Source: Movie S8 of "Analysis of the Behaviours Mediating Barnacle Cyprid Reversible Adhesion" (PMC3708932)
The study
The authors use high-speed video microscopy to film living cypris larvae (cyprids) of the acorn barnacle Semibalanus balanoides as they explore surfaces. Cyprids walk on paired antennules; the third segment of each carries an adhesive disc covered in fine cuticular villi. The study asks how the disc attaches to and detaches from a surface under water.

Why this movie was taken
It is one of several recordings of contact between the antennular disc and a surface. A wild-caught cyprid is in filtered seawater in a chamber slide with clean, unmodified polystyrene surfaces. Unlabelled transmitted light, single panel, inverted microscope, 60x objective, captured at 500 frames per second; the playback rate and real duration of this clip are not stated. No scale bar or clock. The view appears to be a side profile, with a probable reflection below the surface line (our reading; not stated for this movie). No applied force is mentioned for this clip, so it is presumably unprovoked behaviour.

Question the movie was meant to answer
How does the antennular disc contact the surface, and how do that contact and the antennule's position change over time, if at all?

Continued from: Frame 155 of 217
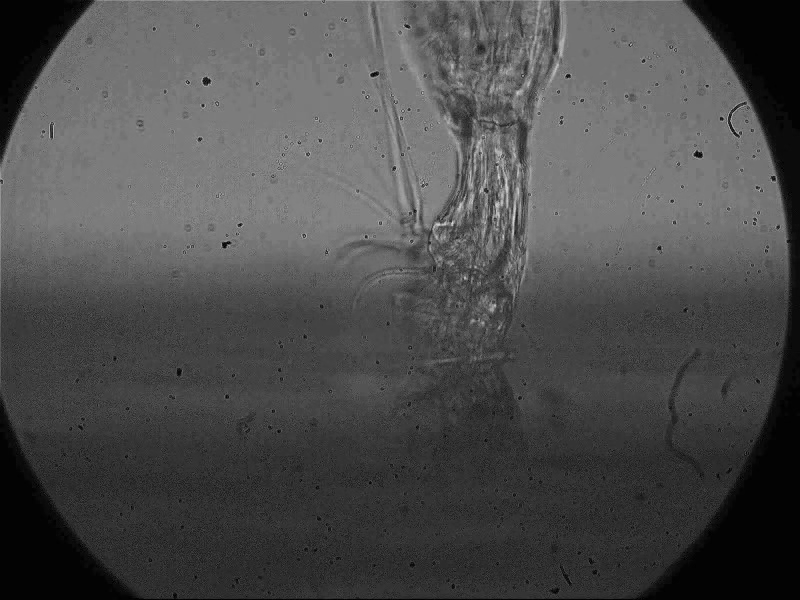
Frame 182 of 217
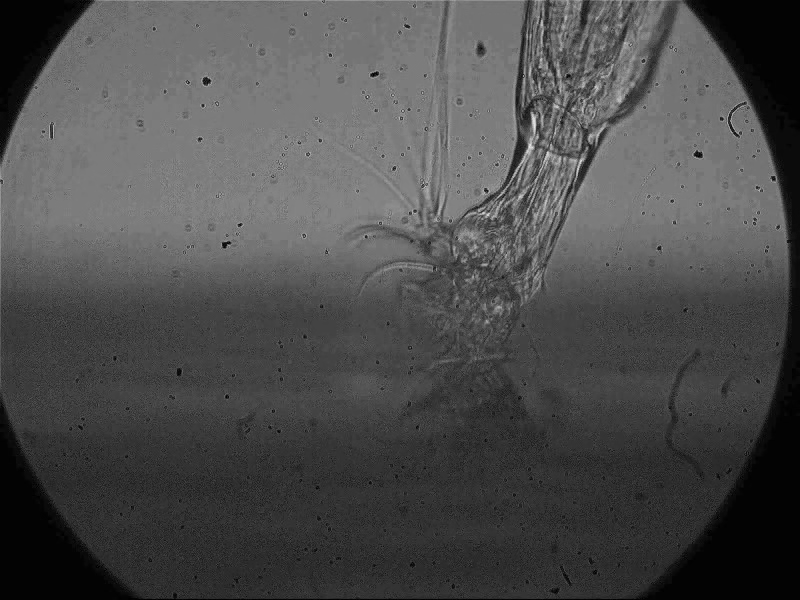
The cyprid leans its antennule away from the fourth-segment side again, returning toward its early steep posture while the disc stays anchored. The lean starts at about frame 160 and then proceeds at a nearly steady rate. The upper joint blurs, then sharpens into a ring with the strands of the upper segment running into it, so the limb is also turning in depth.

Bending is concentrated just above the disc, where the limb wall opposite the fourth segment now overhangs the foot. This is probably the articulation between the second and third segments. The long setae swing upright until about frame 169, then hold nearly still through the rest of the leaning. The fourth segment is carried on the side of the third (PMC9254672), so a hinge above both would let the limb tilt without carrying either along.

The strands slant with the limb into this bend, but whether muscle or body movement drives it is unclear. The contact line keeps its far end in place, but its fourth-segment end dims and draws in slightly, most noticeably around frames 173-177. That edge may be starting to come free under the lean, though it is faint, turning could foreshorten it, and no open gap is resolved.

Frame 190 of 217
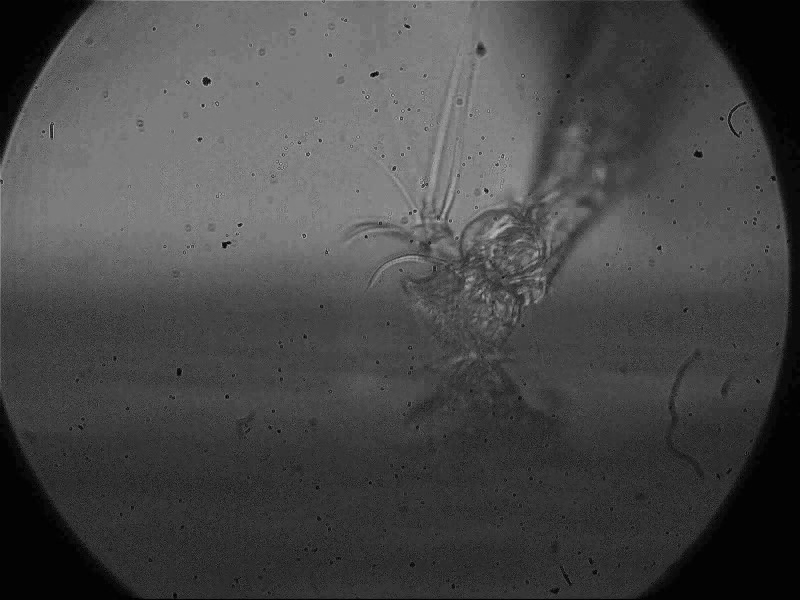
The cyprid now swings its antennule strongly out of the viewing plane, and the movement clearly reaches the attached foot. The turn begins gently and speeds up after about frame 187. The upper segment and its ring-like joint blur into shadow, while the segment below shortens in view and its straight strands bunch into a rounded coil above the disc. This is probably the limb folding toward or away from the viewer at the articulation above the disc, seen almost end-on, rather than muscle visibly contracting.

The long setae tip slightly toward the limb and the lowest curved seta shifts the same way, so the third segment is probably being twisted too. Its flared outline sharpens and now tapers toward the surface. The contact line holds its length until about frame 188, then loses roughly a quarter of it from the fourth-segment end by frame 190, while the opposite end stays put. That could be the disc turning edge-on, or its margin starting to peel as the hinge nears its limit. The one-sided loss favours peeling, but no gap is resolved, so detachment is possible but not shown.

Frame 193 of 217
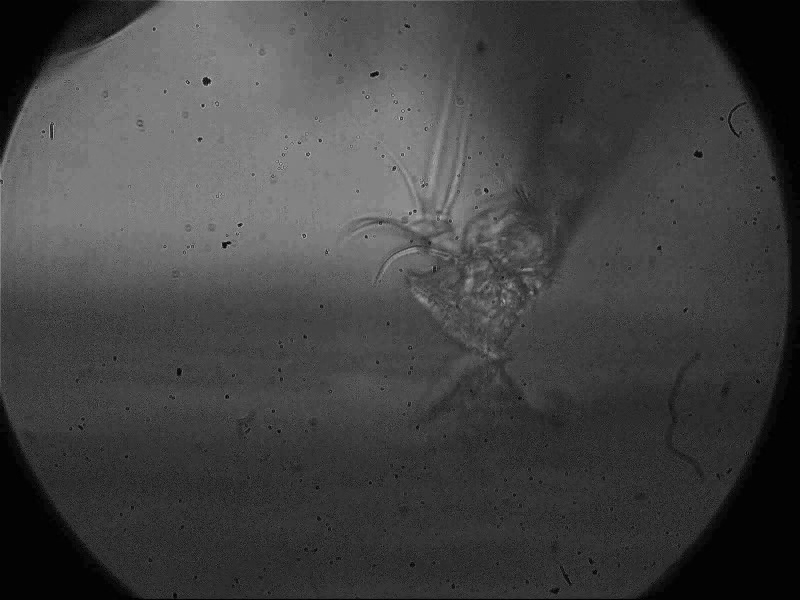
The cyprid now appears to peel its adhesive disc off the polystyrene, the strongest sign of detachment so far. At frame 191 the foot still meets the surface along a short, uneven line; by frame 192 that line has shrunk almost to a point, displaced away from the fourth-segment side, and it holds there at frame 193. A straight, bright, finely textured edge, probably the villus-covered face or rim of the disc, now slants up from this point, with its reflection opening below as a wedge. The margin beneath the fourth segment has therefore probably lifted first, concentrating the load on a small remaining area, so the adhesive can fail progressively. Turning of the disc edge-on may exaggerate the narrowing.

The carapace margin reappears on the fourth-segment side at frame 191 and the upper limb dissolves into shadow, so body rotation probably twists the limb, though its muscles may contribute. The fourth segment barely moves. Release is not yet complete.

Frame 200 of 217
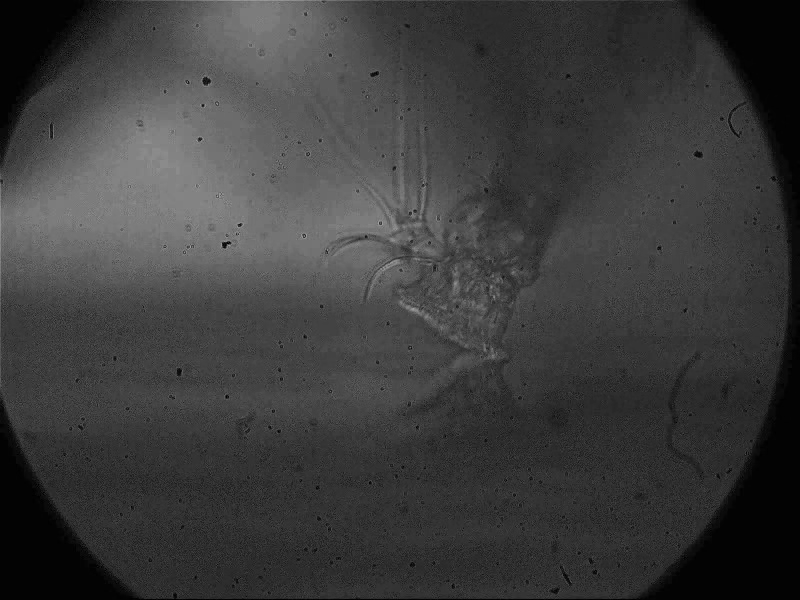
The cyprid now pivots its mostly lifted disc on the last small contact, tipping it back toward the polystyrene rather than pulling it free. The disc margin beneath the fourth segment sinks steadily and the angle between the finely textured face and its reflection narrows, while the opposite wall of the segment becomes steeper. The contact stays small and almost in place, ending as a short foot-like tip, so peeling has paused instead of running quickly to completion as my last note might have implied. Some villi, or adhesive between them and the plastic, probably still hold there.

The fourth segment shifts outward and slightly down with the disc, and its long setae swing from leaning toward the limb to upright. Shared rotation explains much of this, without requiring active flexion. The carapace margin blurs away and the upper limb darkens, so body movement probably drives the tilt. This could be a partial re-lowering or part of a twisting release; turning out of plane may also narrow the angle.

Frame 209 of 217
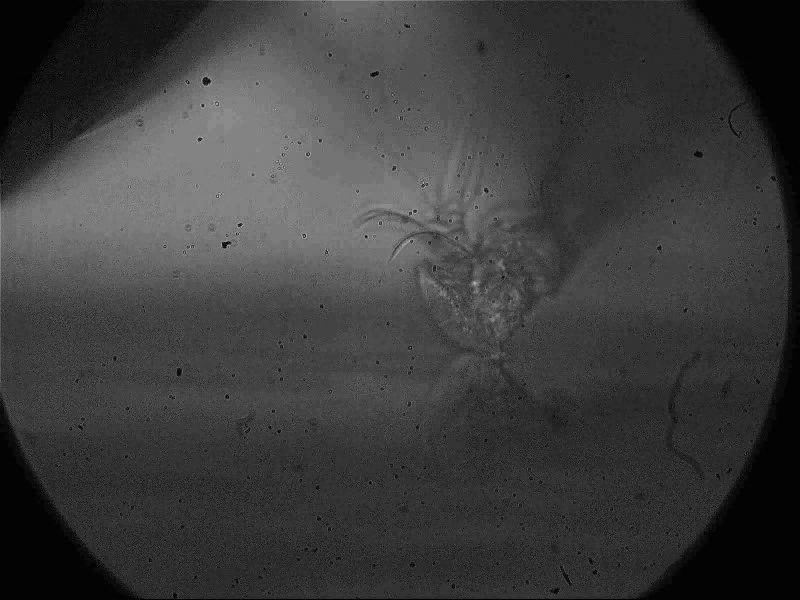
The cyprid now twists its nearly freed disc about the last point of contact, which favours a twisting release over the partial re-lowering I suggested. The disc's straight, slanting edge shortens and bows between frames 201 and 203, then rounds into a broad, finely textured outline by frame 209. This is probably the villus-bearing face or its rim turning out of edge-on view. The margin beneath the fourth segment also rises again, so the earlier narrowing of its angle did not lead to reattachment.

The small contact hardly moves, so some villi or adhesive probably still hold there while the limb rotates above it. That would keep the load on a tiny area, although turning in depth could hide contact elsewhere.

The carapace margin advances on the fourth-segment side, fastest and sharpest after frame 207, and the limb leans further the other way. Body rotation therefore probably supplies much of the twist. The fourth segment moves toward the limb and its long setae blur and appear shorter, as expected if they are carried around with it. Complete release is still not visible.

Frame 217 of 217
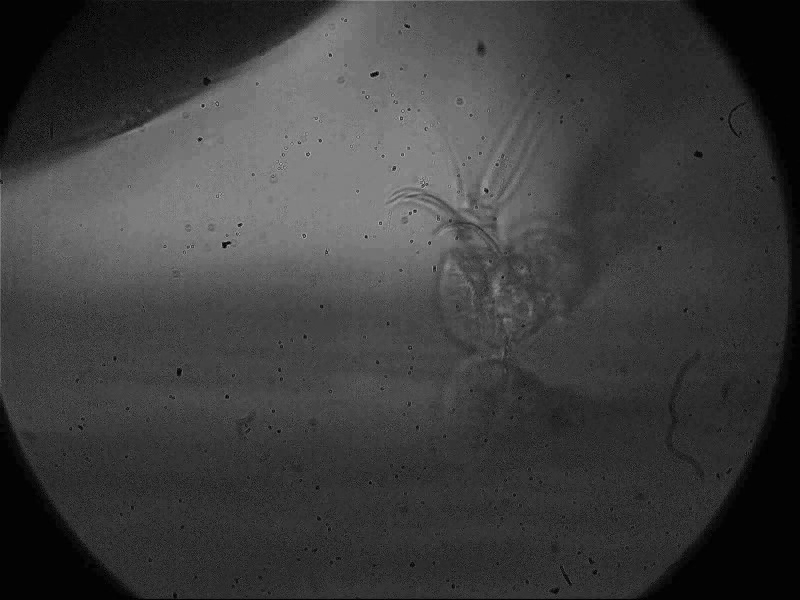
The cyprid keeps twisting its lifted disc about the small remaining contact, and the movie ends before the foot visibly lets go. The third segment rounds steadily, its pointed outer margin curving into a smooth, broad outline, so the disc face or the segment's flank is probably turning toward the viewer. The contact hardly moves and now looks like a short, thin strand between the segment and its reflection. It could be a last tuft of villi, stretched adhesive or a disc seta, and turning in depth could still hide other contact.

The fourth segment is carried up and toward the limb, and its long setae sharpen and tip the same way. Since it moves with the third segment, shared rotation explains most of this. The carapace margin spreads toward the limb and flattens in slope while its outer part stays almost level, so the body is rolling more than advancing, and probably drives the twist.

The sequence therefore supports edge-first peeling followed by twisting, rather than a straight pull-off. Final release is not shown, so the cyprid may be about to let go or may be holding for a while by this small edge.

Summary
The cyprid uses its antennule as a jointed strut on an adhesive foot: the disc grips while the joints above it absorb body movement. Times are frame numbers because the real duration is not stated. From frames 1 to about 188 the disc keeps its place while the body turns about the limb. The limb leans away from the fourth-segment side (by 28), twists as the carapace margin comes round on that side and withdraws again (34-74), leans the opposite way (97-115), straightens (115-125) and leans back (160-188). A blurred, banded structure, perhaps the partner antennule swung free, crosses behind or in front of the limb in one direction at frames 16-31 and back at 61-83. Bending is concentrated just above the disc, so little of this load visibly reaches it. Between about 140 and 155 the fourth segment swings largely on its own, probably sampling water. From about frame 187 the limb turns strongly out of plane, and at 189-192 the margin beneath the fourth segment appears to lift, leaving a small contact at the opposite edge. The disc pivots there (193-200) and twists until frame 217, probably driven largely by body rotation. Final release is not shown.

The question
The movie answers this partly. The disc is already attached at frame 1, so first contact is not shown. It then tolerates leaning both ways and twisting (frames 28, 74, 101, 182). Its contact line shortens by roughly a quarter between frames 1 and 182, all from the fourth-segment side and mostly in small steps while the limb turns; the opposite end stays put. Between frames 188 and 192 contact collapses toward that fixed end, and at 217 only a thin strand remains. This supports edge-first peeling followed by twisting, not a straight pull-off. Another recording from this study, of an ordinary footstep, also shows the fourth-segment side lifting first and the last contact at the opposite edge. Turning of the disc in depth could exaggerate the narrowing, and the movie measures no force. In a different view of the same kind of attachment, the disc stays in place for more than 100 frames and then leaves within about two, a jerk the authors take to imply adhesion.

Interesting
The disc may lose contact slowly before the fast peel. Repeated turning could start edge failure that later twisting completes. Confidence is low, because that end of the line is faint and rotation could foreshorten it. Interference reflection imaging from below, synchronised with side views, would measure true contact area.

The body passes from one side of the anchored limb to the other and back, while the foot does not move. The larva may be surveying its surroundings from one foothold, or testing or loosening the bond. Confidence is moderate that the body turns, and low about its purpose or the identity of the crossing structure. Wider views that include both antennules would settle which parts move.

The fourth segment moves while the limb above the disc is nearly still (frames 140-155), so the larva may sample water without loosening its grip. Confidence is moderate that the movement is active, and low that it is sensory. Filming across many steps, with and without settlement cues, and recording from its muscles or sensory neurons would test this.

The last contact looks like a thin strand while the limb twists above it (frame 217). It could be stretched adhesive, a tuft of villi or a seta. Another recording from this study is described as showing adhesive bridge disc and surface briefly on removal, so adhesive is plausible, but confidence is low. Longer recordings through release, followed by protein staining or atomic force microscopy of that spot, would show whether adhesive remains there.

